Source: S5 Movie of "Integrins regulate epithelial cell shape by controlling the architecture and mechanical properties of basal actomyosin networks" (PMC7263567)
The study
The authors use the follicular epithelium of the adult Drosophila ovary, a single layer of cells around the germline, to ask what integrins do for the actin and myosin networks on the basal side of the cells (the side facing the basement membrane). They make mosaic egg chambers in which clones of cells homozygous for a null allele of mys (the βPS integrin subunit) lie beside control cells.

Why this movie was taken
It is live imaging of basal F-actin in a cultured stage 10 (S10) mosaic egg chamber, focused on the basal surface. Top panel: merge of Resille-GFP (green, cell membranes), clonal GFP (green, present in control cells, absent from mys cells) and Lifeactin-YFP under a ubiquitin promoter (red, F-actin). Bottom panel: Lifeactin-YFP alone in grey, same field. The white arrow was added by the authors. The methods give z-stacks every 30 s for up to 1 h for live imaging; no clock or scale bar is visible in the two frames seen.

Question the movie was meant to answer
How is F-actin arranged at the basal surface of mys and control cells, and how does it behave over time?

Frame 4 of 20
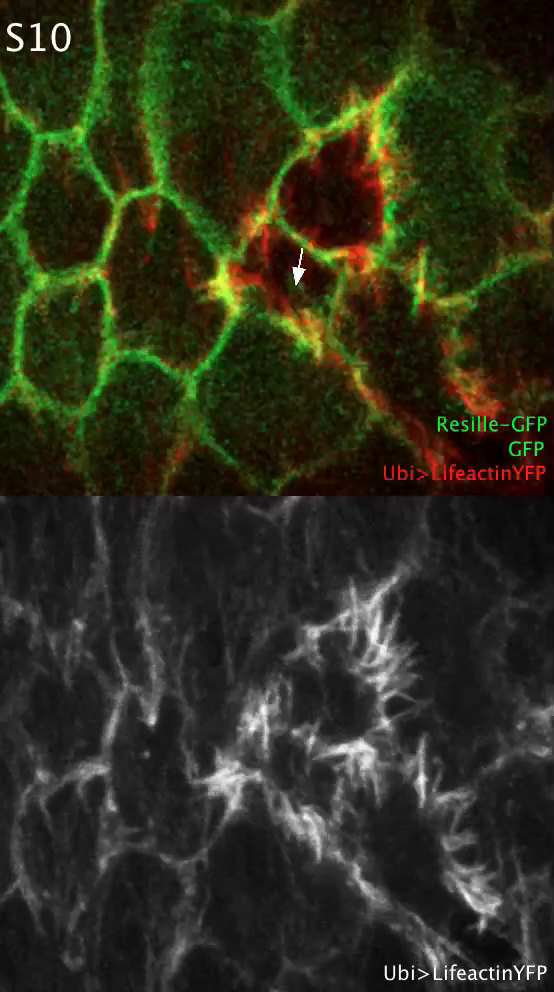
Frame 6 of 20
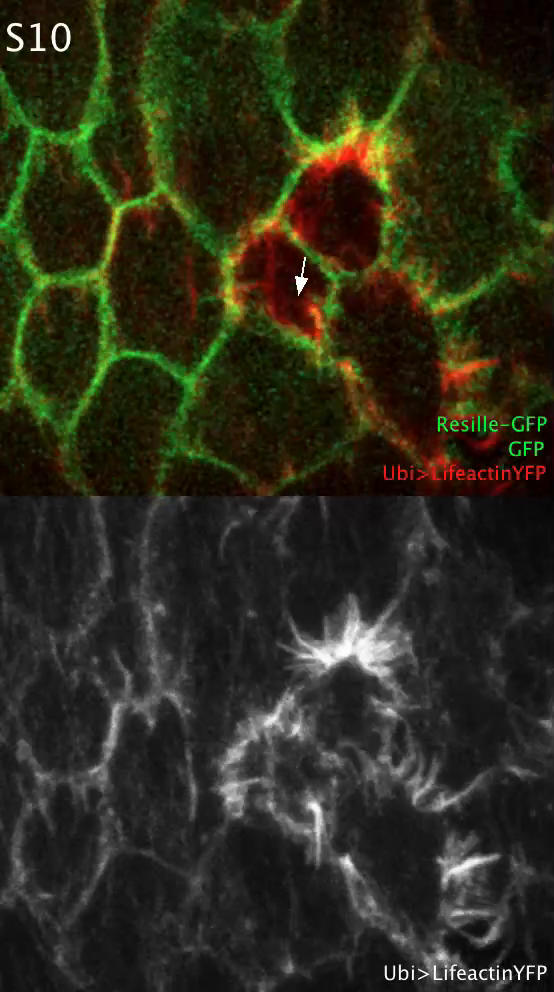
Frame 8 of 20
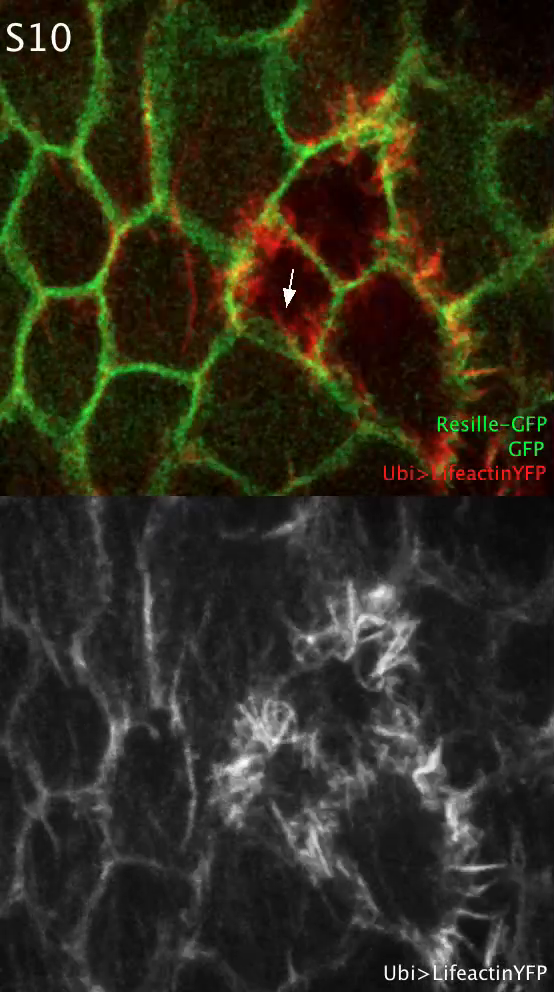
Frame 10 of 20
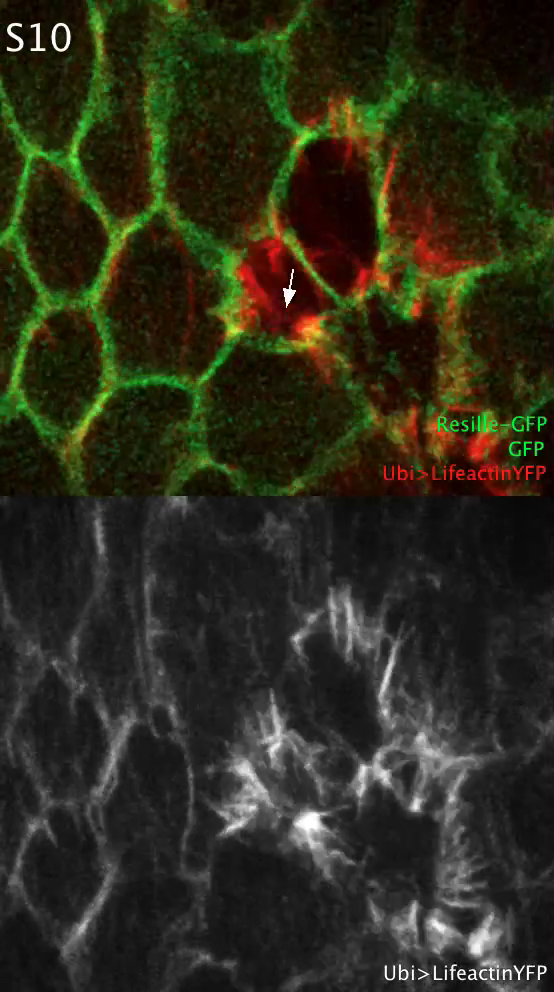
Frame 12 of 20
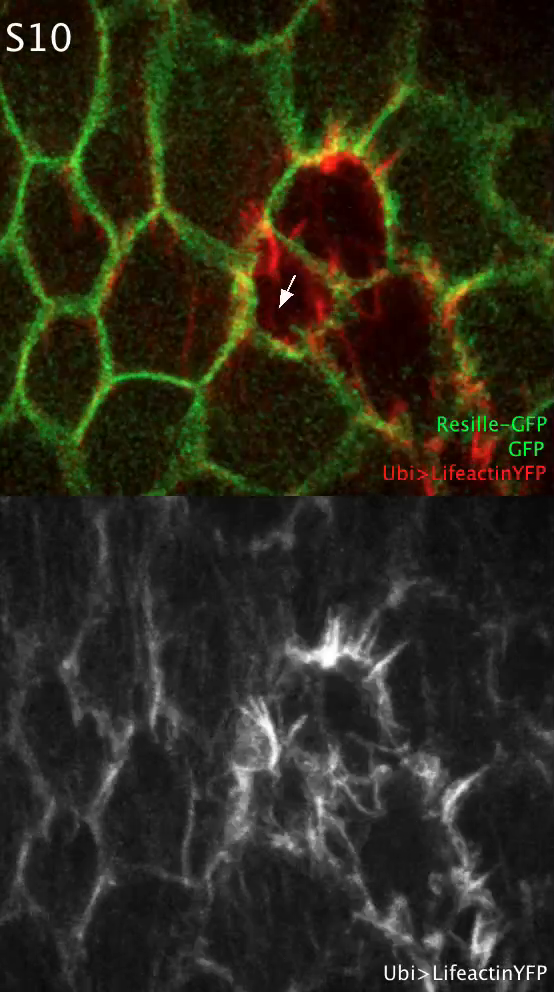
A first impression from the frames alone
Without βPS, thick actin bundles are rooted at one end on the cell cortex and have a free, moving end over the cell's own middle. Seen: bundles run inward from the outline and stop within the clear base (frames 3, 14-16, 18-19), and some curve or hook at the inner end (frame 18). Most change within one or two frames, and the arrowed cell's stout ones last a few frames. Known: wild-type basal fibres have integrin and talin at both ends. Inference: these are one-ended, flexible bundles, a state distinct both from a two-ended stress fibre and from a filopodium pushing out under a neighbour. Cell-cell junctions may hold the rooted end. The notes focused first on outward spikes, but the inward class may be the more direct result of losing matrix anchorage.

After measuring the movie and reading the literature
Inward actin spikes in integrin-less cells often cross borders
Fly egg-chamber cells lacking integrin show moving actin bundles ending over the clear middle of the cell, as the authors already reported, but 63 of 184 detected bundle segments run straight on across the cell outline, so the idea that they are held at one end by the cell's own edge is not supported.

First the limits. Which cell owns each bundle, and whether a membrane wraps it, cannot be tested in these files: that needs single-cell labels and the original z-stack. All counts come from one egg chamber.

Cells lacking integrin lose their grip on the basement membrane. The first reader saw thick actin bundles running inward over the cell's middle and took them to be one-ended, rooted on the cell's own cortex.

The inward bundles are real. Three of three mys cells carry about 3.4-4 per frame, in every frame scored, against 0.3-1.5 in four controls. They turn over quickly, although one stout fan can be followed for six frames. Toothed mys membranes appear in two of four other movies.

They are also what the movie was made to show. Its legend says the arrow marks protrusions emerging from the cortex and projecting towards the cell centre; the text adds that they lack myosin, and Fig 2 shows this field.

The root is where the reading fails. The showcased fan lies across the outline in seven of eight frames. In frames 12-15 its strands merge inside the cell and splay outside. Over the movie 63 of 184 segments run on in line past the outline; comparison paths do so in 8.5% (displaced along the rim, on a bundle), 3.6% (same start, rotated) or 2% (displaced, any start) of cases.

Several results limit that. The other 121 segments did not score as crossing, so one-ended bundles may exist. The fan's inner end moved more than its outer tip, which suits the first reader. Most importantly, the few segments in control cells cross equally often, 18 of 48. Crossing is therefore not a property of losing integrin; only the number of bundles differs. Resille along the shafts is weak and does not decide membrane wrapping.

Wild-type follicle cells of this stage have intercellular filopodia that penetrate the neighbour's cortex (PMC7174421), so crossing may be ordinary. The source reports that abi RNAi removes the mys protrusions, which suits an assembled protrusion better than a severed stress fibre. A membrane tilted in depth is a live alternative. A reviewer asked a related question about inside or outside, and the authors changed only the wording.

Conclusion: the observation is the authors' own. One-ended rooting in the cell's own cortex is not supported, and its clearest examples contradict it. The crossing count is new as a measurement, but its cause and ownership are untested and it is not specific to the mutant.

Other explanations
1. One-ended bundle in its own cell, rooted at the cortex (first reader). For: 121/184 segments do not score as crossing; inner ends moved more than outer tips in the fan; little Resille on shafts. Against: the showcased fan and the frame 19 bundles cross the outline. Needs single-cell labels. Probability 0.2 as the main account; a subset may well exist.
2. Back-to-back bundles of two cells meeting at one junction. For: would look continuous across the membrane peak; the authors suggest protrusions of two mutant neighbours pull in opposite directions. Not separable here from a single filopodium; it is included in the 0.5 for border-spanning structures.
3. Projection or tilted membrane: bundle in one cell, outline at another depth. For: 20-23 slices of 0.42 um, maximum projections used for quantification; control cells spread over mys cells; equal crossing in controls is what a generic projection effect would give. Against: crossing also between two mys cells, 19/57. Needs the z-stack. Probability 0.3.
4. Detector noise or compression: unlikely, since control counts are low and three nulls give 2-8.5%.

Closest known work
Nearest: PMC7263567 (source, opened): same movie, same protrusions, same inward direction, myosin-free. Left over: the border-crossing count (63/184), which is a measurement and not a mechanism.
PMC7174421 (opened at passages): S9-S10B wild-type follicle cells have intercellular filopodia whose bundles radiate from medial stress fibres, interdigitate and penetrate the neighbour's cortex, with E-cadherin, under Cdc42. Same: basal actin bundles crossing borders in this tissue and stage. Differs: no mys clones in the passages read, and dorsal-ventral polarity. With 18/48 crossing in controls here, the crossing may simply be this known behaviour.
PMC9752845 (opened at passages): Parvin/ILK clones; nothing on such bundles found.
PMC2845098 and PMC5399299: search openings only, not opened.

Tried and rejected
A mys-specific crossing claim: rejected, because control segments cross as often (18/48 against 63/184). Resille along bundles as a test of membrane wrapping: undecided, overlapping ratios and bleed-through. The first null (2%) was lenient; two stricter ones were added (8.5% and 3.6%). Region-wide green/YFP correlation was confounded by membrane at polygon edges. A failed script was rerun. Segmentation outlines in a check did not display legibly; the arrowed cell's outline was checked by overlay in frames 11-18, those of the upper, third and control cells were not, and the third cell was excluded before frame 8. Literature search for one-ended stress fibres gave no match.

